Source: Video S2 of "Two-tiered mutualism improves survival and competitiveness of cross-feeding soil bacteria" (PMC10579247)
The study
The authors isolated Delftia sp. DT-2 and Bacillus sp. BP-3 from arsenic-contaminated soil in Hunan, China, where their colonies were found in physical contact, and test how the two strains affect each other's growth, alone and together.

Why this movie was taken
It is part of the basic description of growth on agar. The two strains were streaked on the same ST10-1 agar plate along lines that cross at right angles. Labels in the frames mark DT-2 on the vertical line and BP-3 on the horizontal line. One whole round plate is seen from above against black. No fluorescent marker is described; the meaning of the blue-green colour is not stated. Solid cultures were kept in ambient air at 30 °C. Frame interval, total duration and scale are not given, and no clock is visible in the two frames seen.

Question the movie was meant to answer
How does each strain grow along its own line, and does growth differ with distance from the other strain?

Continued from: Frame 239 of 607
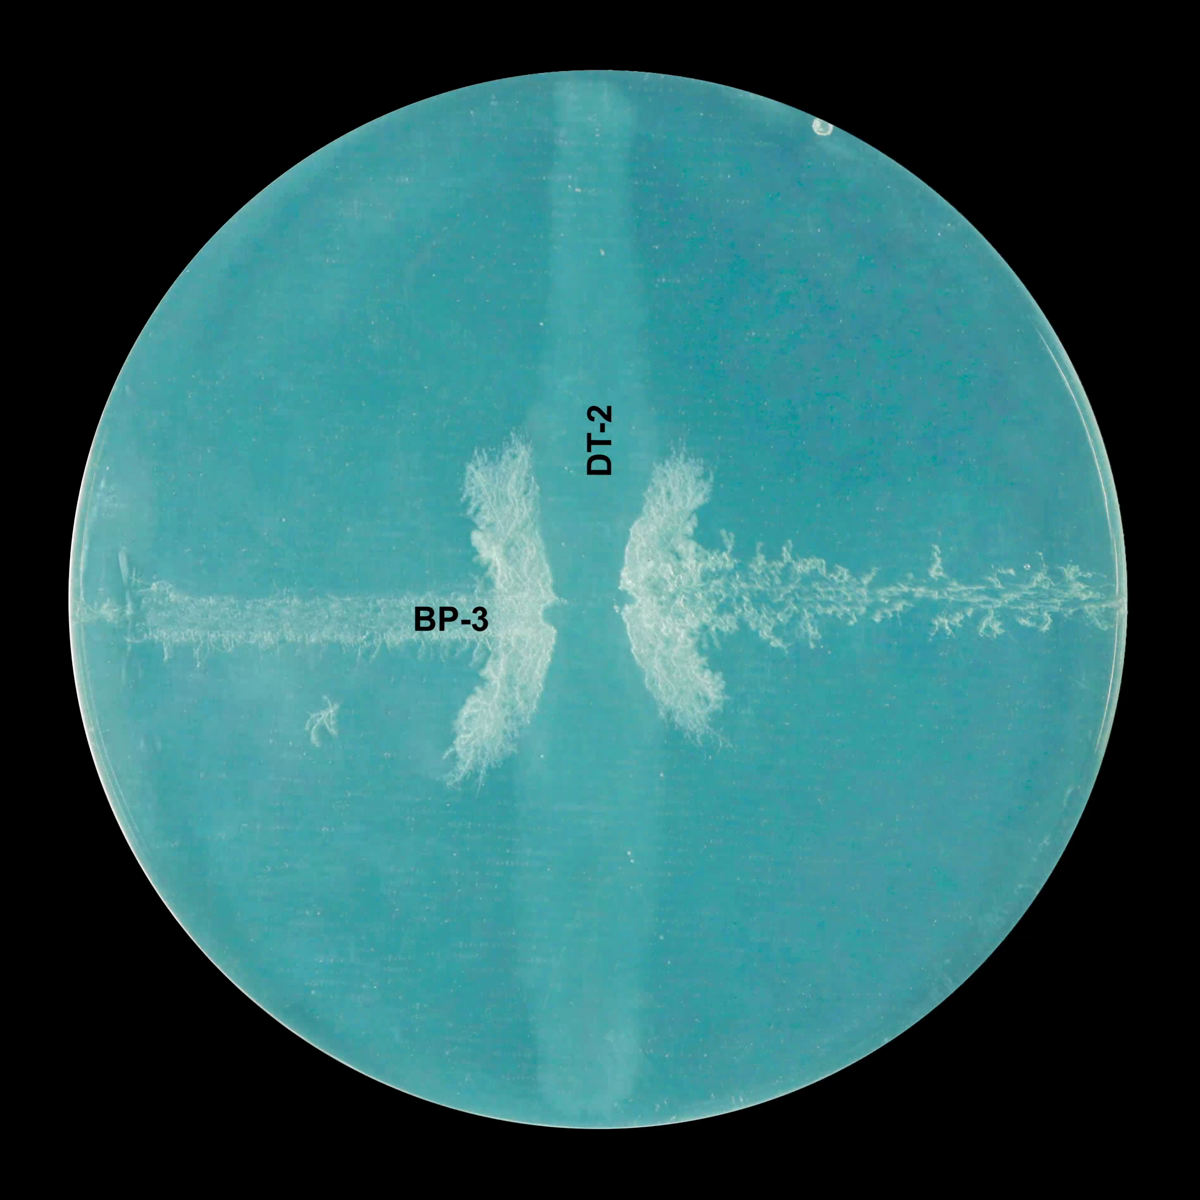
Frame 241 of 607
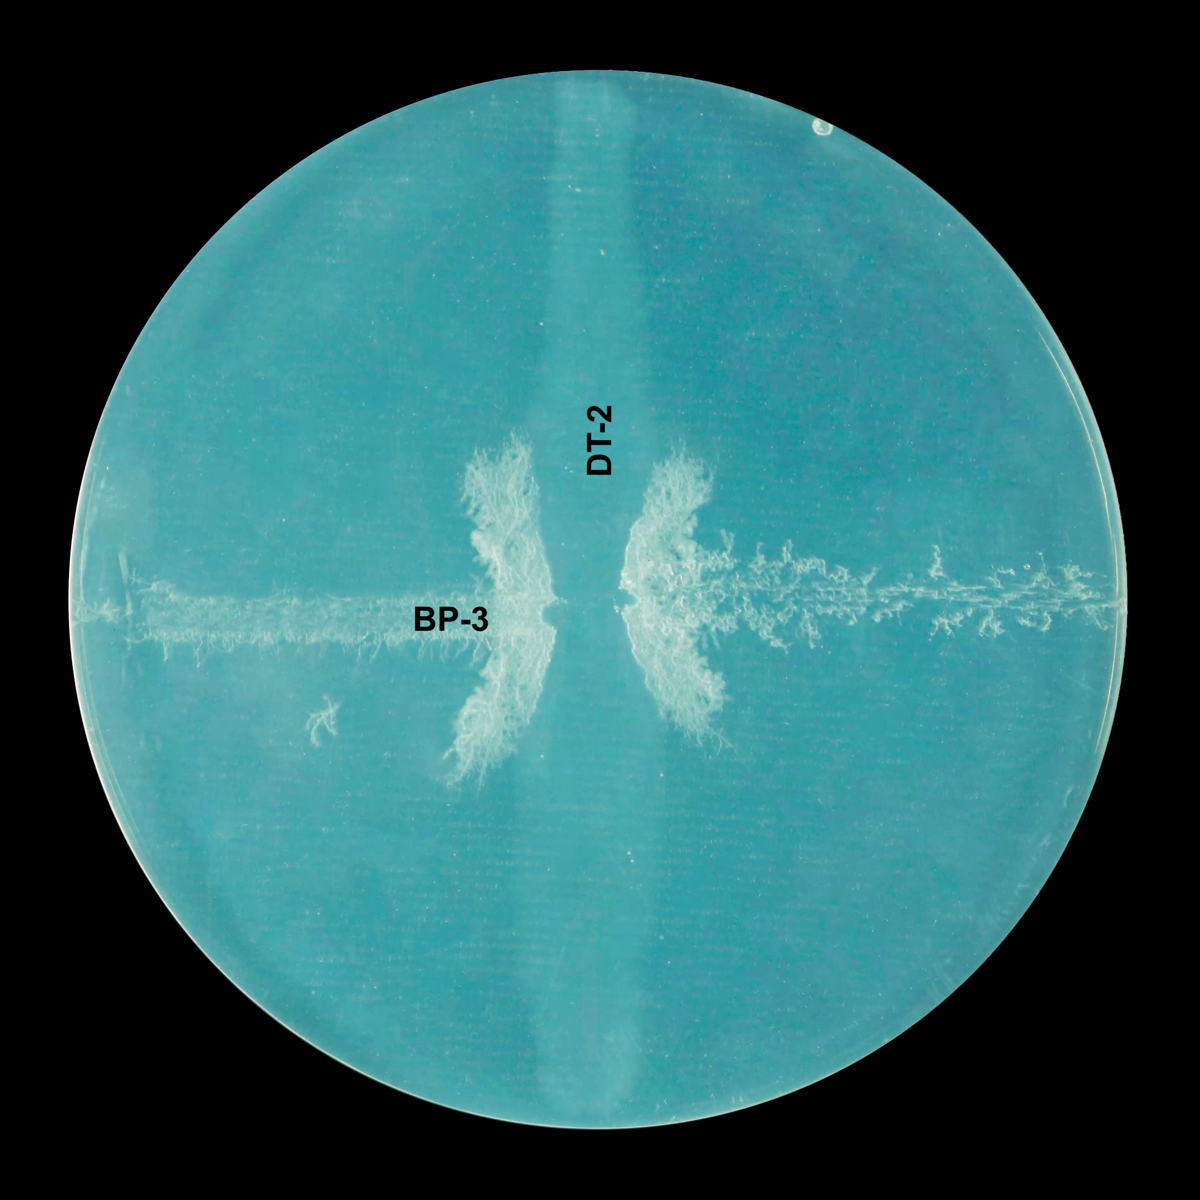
Neither strain changed measurably over these two frames. They lie where one photograph gives way to the next, so the lack of change says nothing about how fast BP-3 grows; a few wing-tip strands look crisper only because the image is refreshed. The older wing, the distal strands and the isolated tuft keep their outlines, so distal BP-3 shows no sign of spreading again.

DT-2 holds the same margins, including the flare beside the crossing, and BP-3 still does not visibly enter its band. The interval therefore cannot show whether BP-3 promotes DT-2's spread there, nor whether DT-2 feeds BP-3 or removes an inhibitor. The slight tone shift spans the whole plate instead of forming a gradient around either strain, so it is imaging and not a diffusing product.

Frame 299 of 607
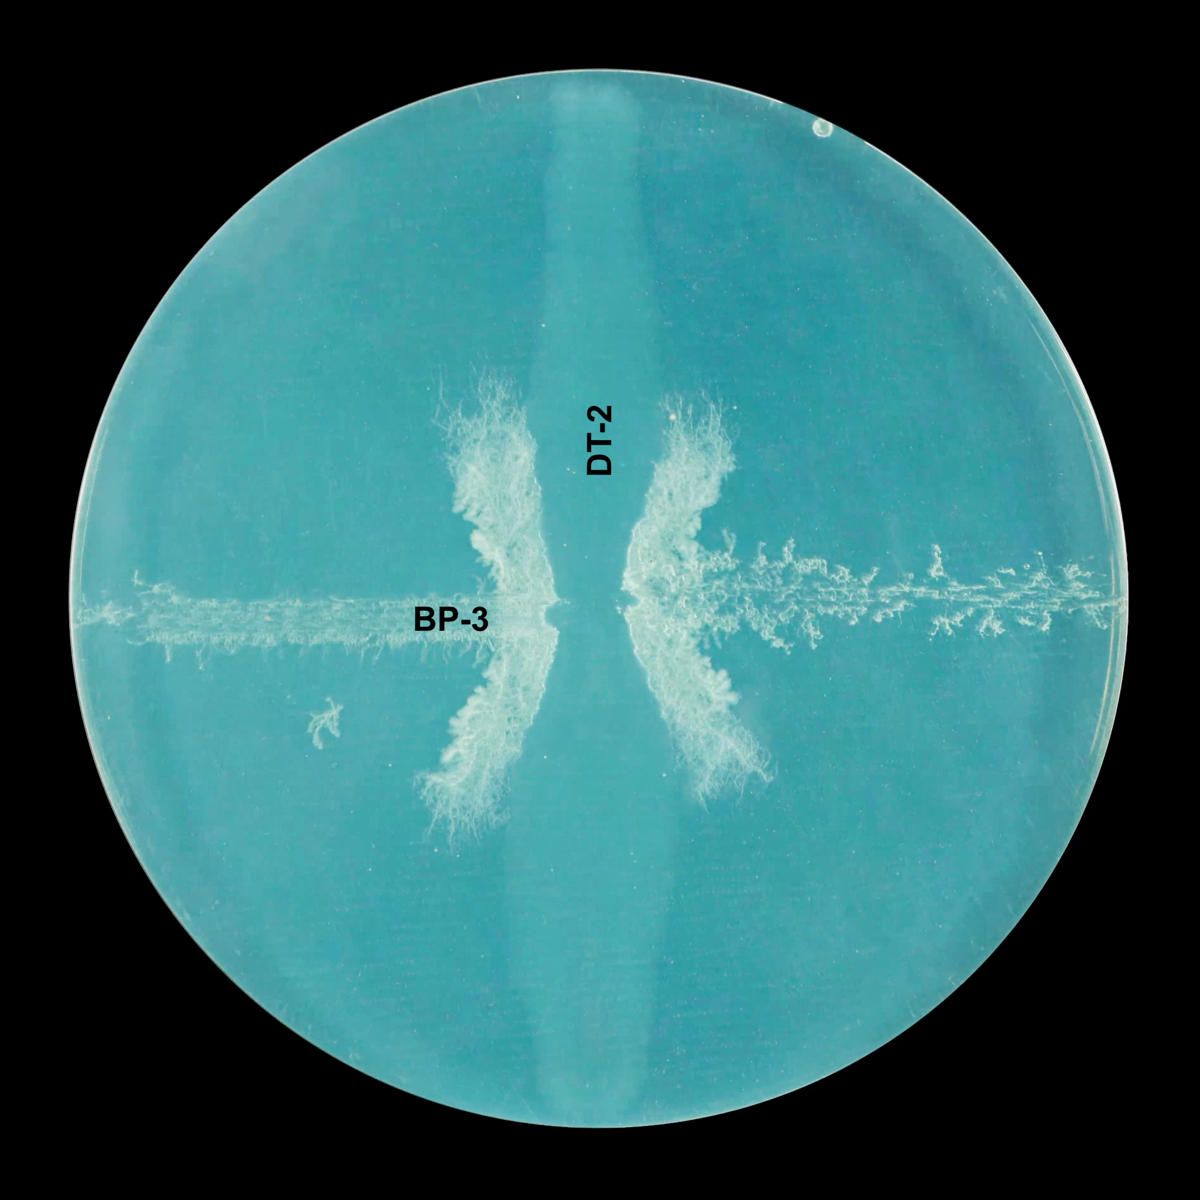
BP-3 keeps growing along DT-2's flanks, but most tips gain less from one photograph to the next. Three of the four wing tips advance clearly at first and then only about 1% of the plate's width, while the leading tip gains about 2% both times. The photographs may not be evenly spaced, so shrinking nutrients or a weakening DT-2 effect is possible but not shown. Fine, loose strands stand out at the tips first and the space between them then fills in, which suggests strands explore first and growth behind them thickens the mass. Older wing segments hold their inner margins and add little at their lobed outer edges, while the distal strands and isolated tuft keep their outlines.

DT-2 also widens, most clearly just beyond the wing tips, less toward the rim. The wings' outward curve follows this margin, supporting the idea that BP-3 tracks a moving DT-2 border. Because DT-2 also bulges ahead of the tips, direct pushing by BP-3 is less likely. Confinement between the wings explains its narrow waist, but not its narrowing toward the rim; a diffusible benefit from BP-3 could, as could uneven streaking or drier agar there.

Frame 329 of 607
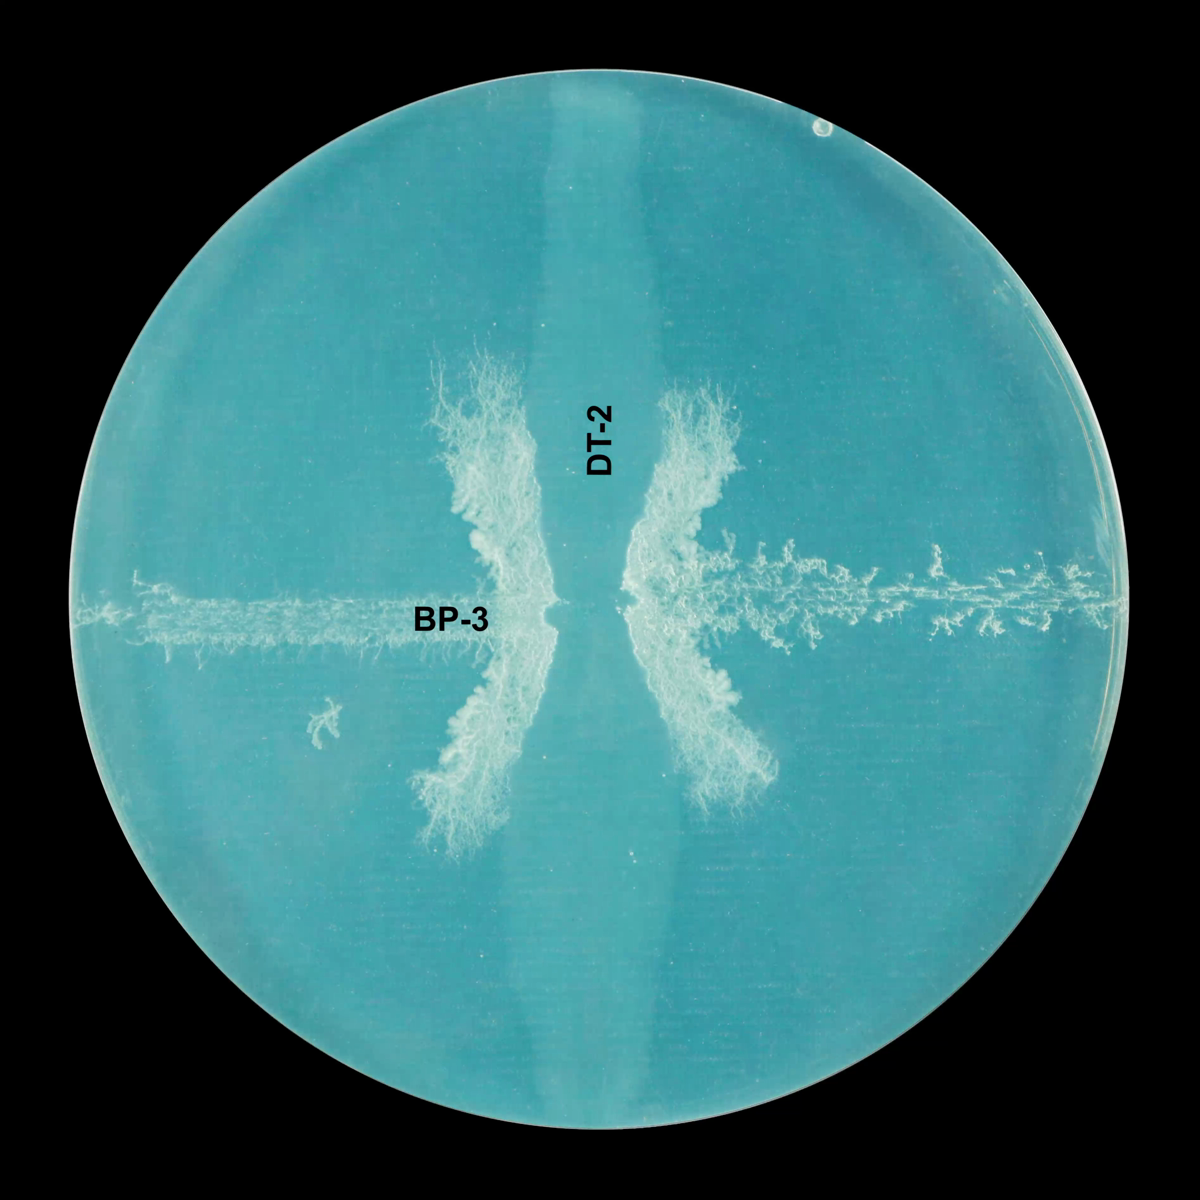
BP-3 still grows only at its wing tips, and its advance is small and gradual. Fine strands extend slightly farther along DT-2's flanks, and the space just behind them fills in, so the front continues to explore first and thicken later. The tips no longer advance alike. The one with the longest, loosest strands gains most, while its neighbour across the band gains least and mainly thickens. As they share similar exposure to DT-2, the difference probably comes from local conditions such as moisture, nutrients or strand crowding, which the frames cannot separate.

The tips also splay a little outward, yet the older wing's lobed edge, the distal strands and the isolated tuft stay put. Whatever DT-2 changes is therefore still enough to support growth at the front, but has not revived the arrested cells.

DT-2 widens at most marginally beyond the tips and stays fixed between the wings, so this interval adds little on whether BP-3 benefits it.

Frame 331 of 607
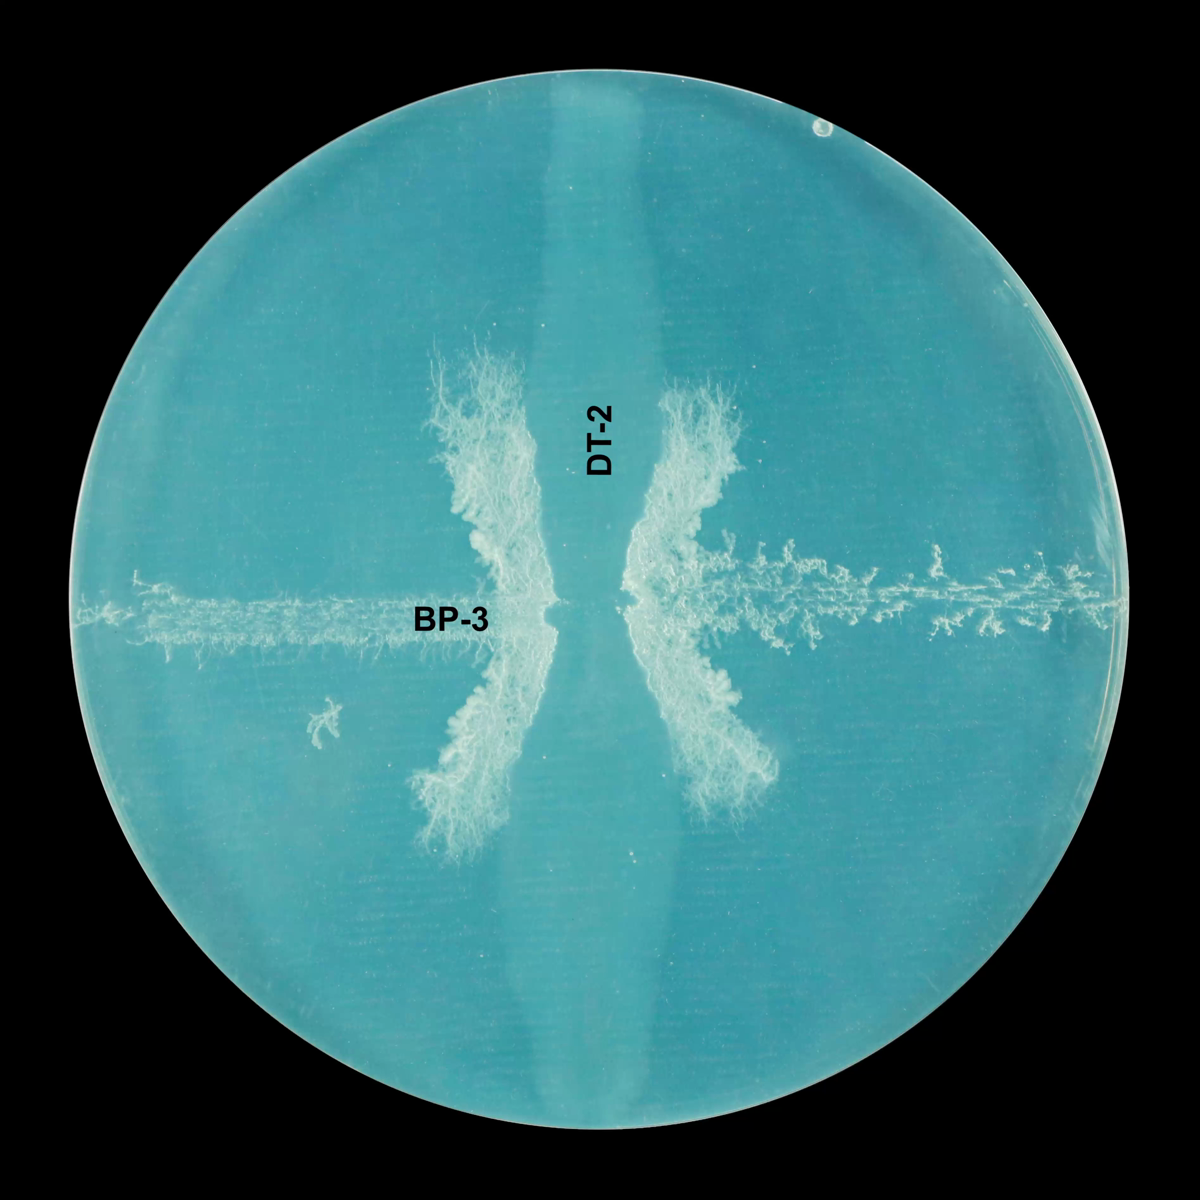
Neither strain changed measurably over these two frames, which fall inside a single dissolve between photographs and so cannot show whether BP-3 is extending, slowing or at rest. The fine strands at the wing tips keep their places within frame-to-frame variation.

On the arm with sparse distal growth, each tuft and strand keeps its outline right up to where it joins the dense wing. The boundary between BP-3's two growth states is therefore holding, with no sign that DT-2's favourable effect is reaching farther outward or that distal cells are spreading again. Cells could still be dividing in place, metabolically active or sporulating there without changing the outline.

DT-2 keeps its margins, both between the wings and where it bulges beyond them, and BP-3 does not visibly enter its band. This interval cannot separate feeding from removal of an inhibitor, or show whether BP-3 benefits DT-2.

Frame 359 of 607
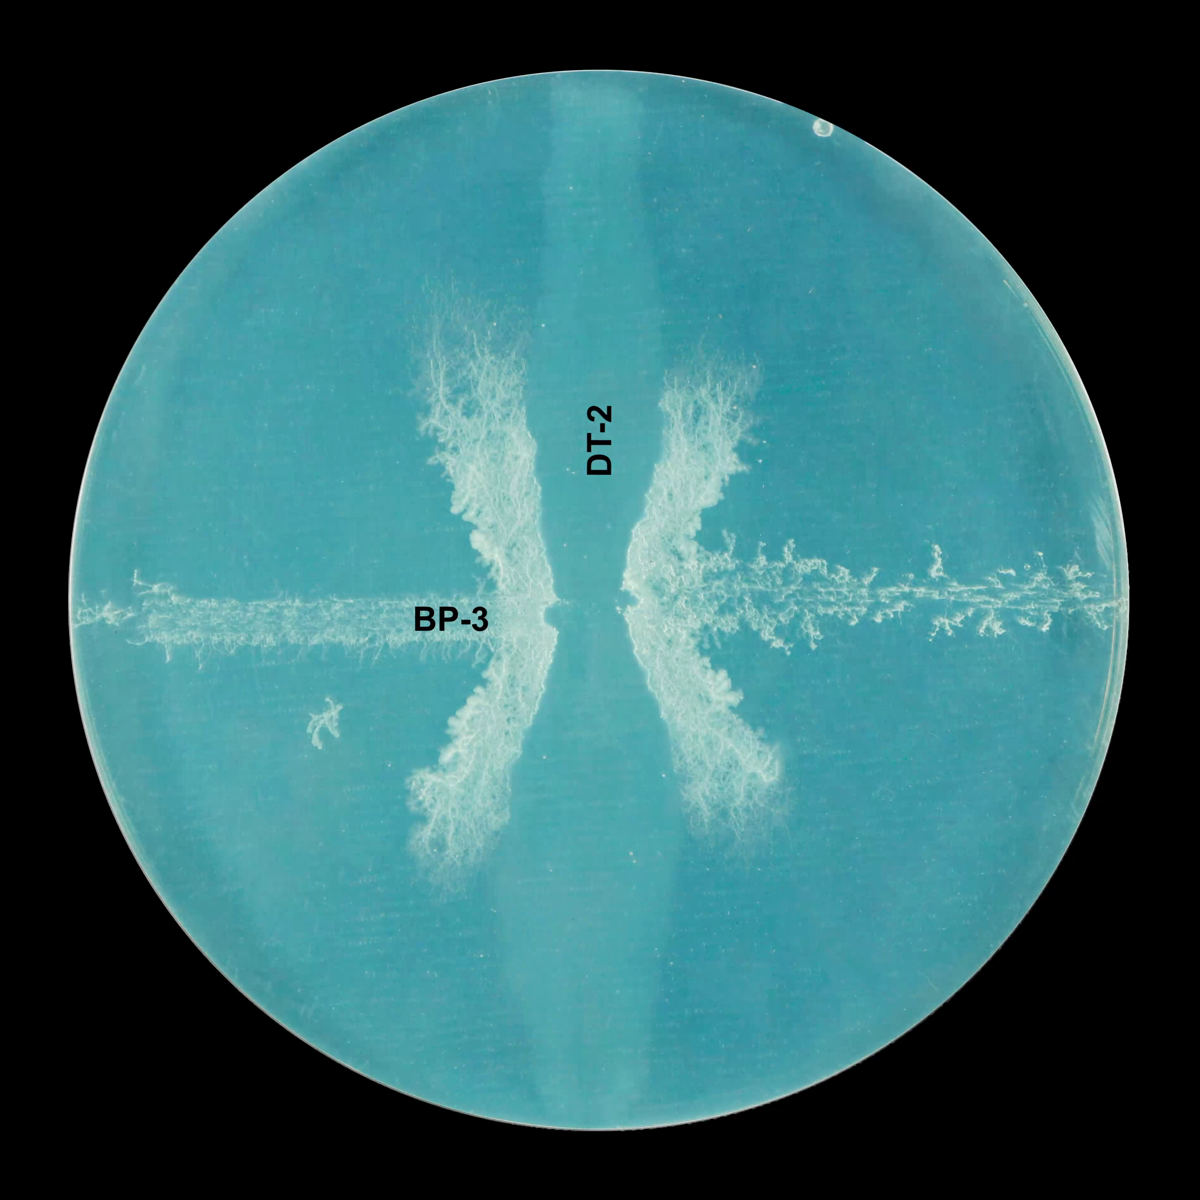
BP-3 has spread well beyond its former wing tips: a fringe now lies ahead of all four, along DT-2's flanks and slightly outward, farthest at the tip that already led. This weakens my earlier suggestion that extension was slowing because nutrients or DT-2's effect were steadily running out.

The fringe brightens in place instead of creeping forward, because the movie is dissolving to a later photograph. Its faintness, its apparent start midway and its simultaneous appearance at all four tips therefore come from the editing; they are not evidence that growth came in a burst or that the cells were sparse. What is real is that strands now occupy agar that was bare, probably chains of cells extending into unused medium beside DT-2.

The distal strands and isolated tuft keep their outlines, so whatever supports this spread still helps only the active front. DT-2's margins hardly move, and BP-3 remains outside its band.

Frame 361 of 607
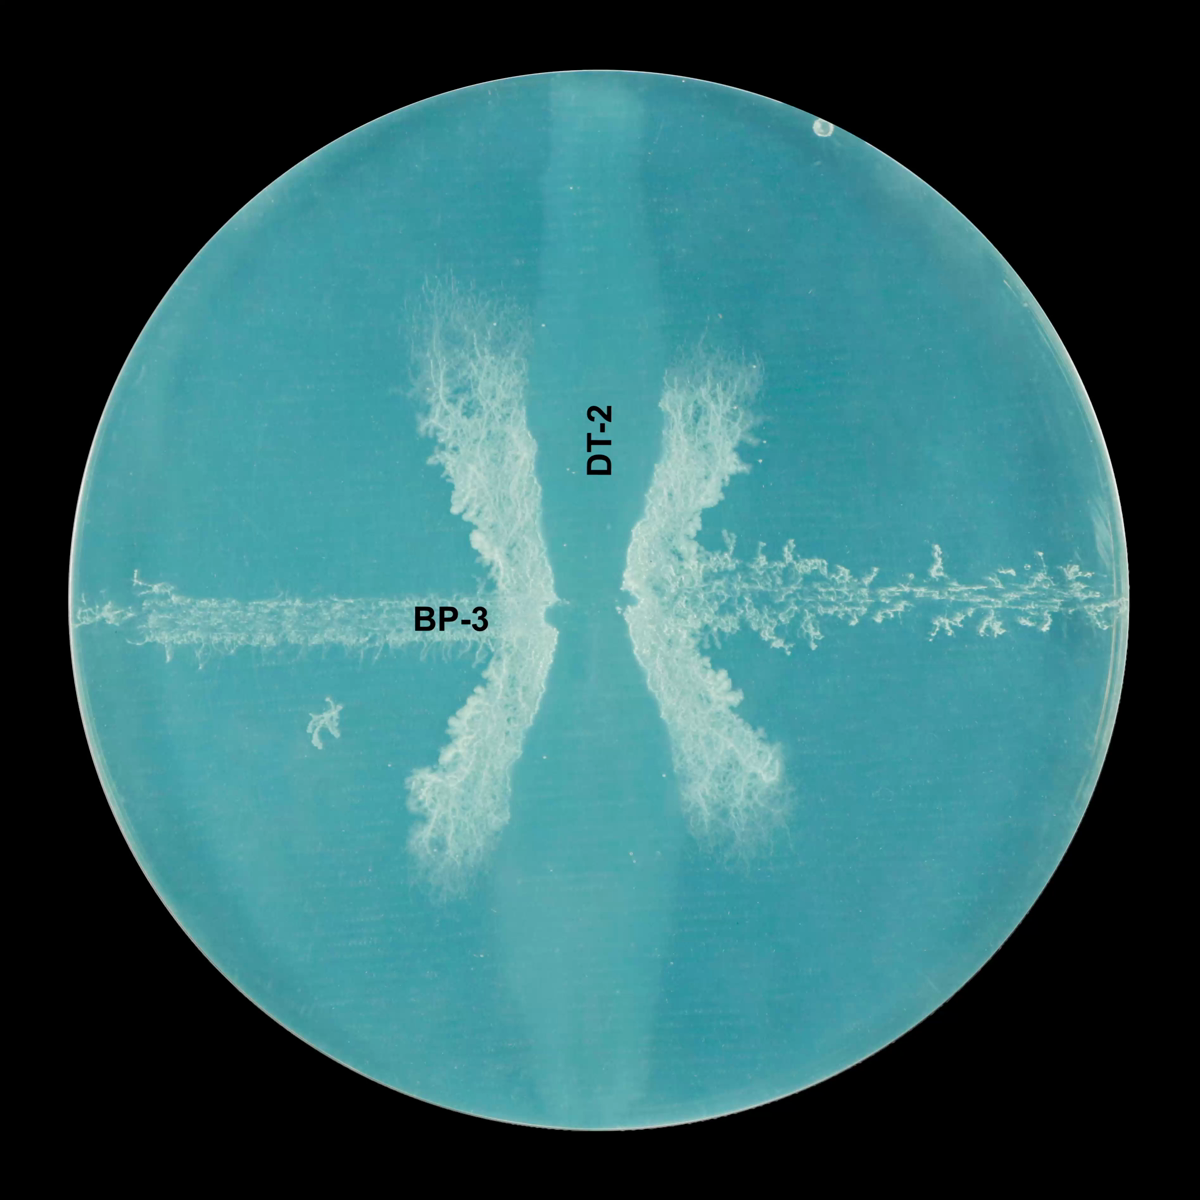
BP-3's new fringe looks denser at all four wing tips, most clearly at the leading one, but this is the same dissolve continuing, with an image refresh between these two frames. Strands gain contrast without changing place. The step therefore does not show faster growth, and it cannot tell whether exploring and thickening overlap or alternate.

The layout is still informative: the outermost strands lie apart, while behind them the wing is a close mesh, as expected if chains extend first and daughter cells later fill the gaps. The older wing, distal strands and isolated tuft keep their outlines, so spread remains limited to the front beside DT-2. DT-2's margins do not measurably move, and BP-3 does not visibly enter its band.

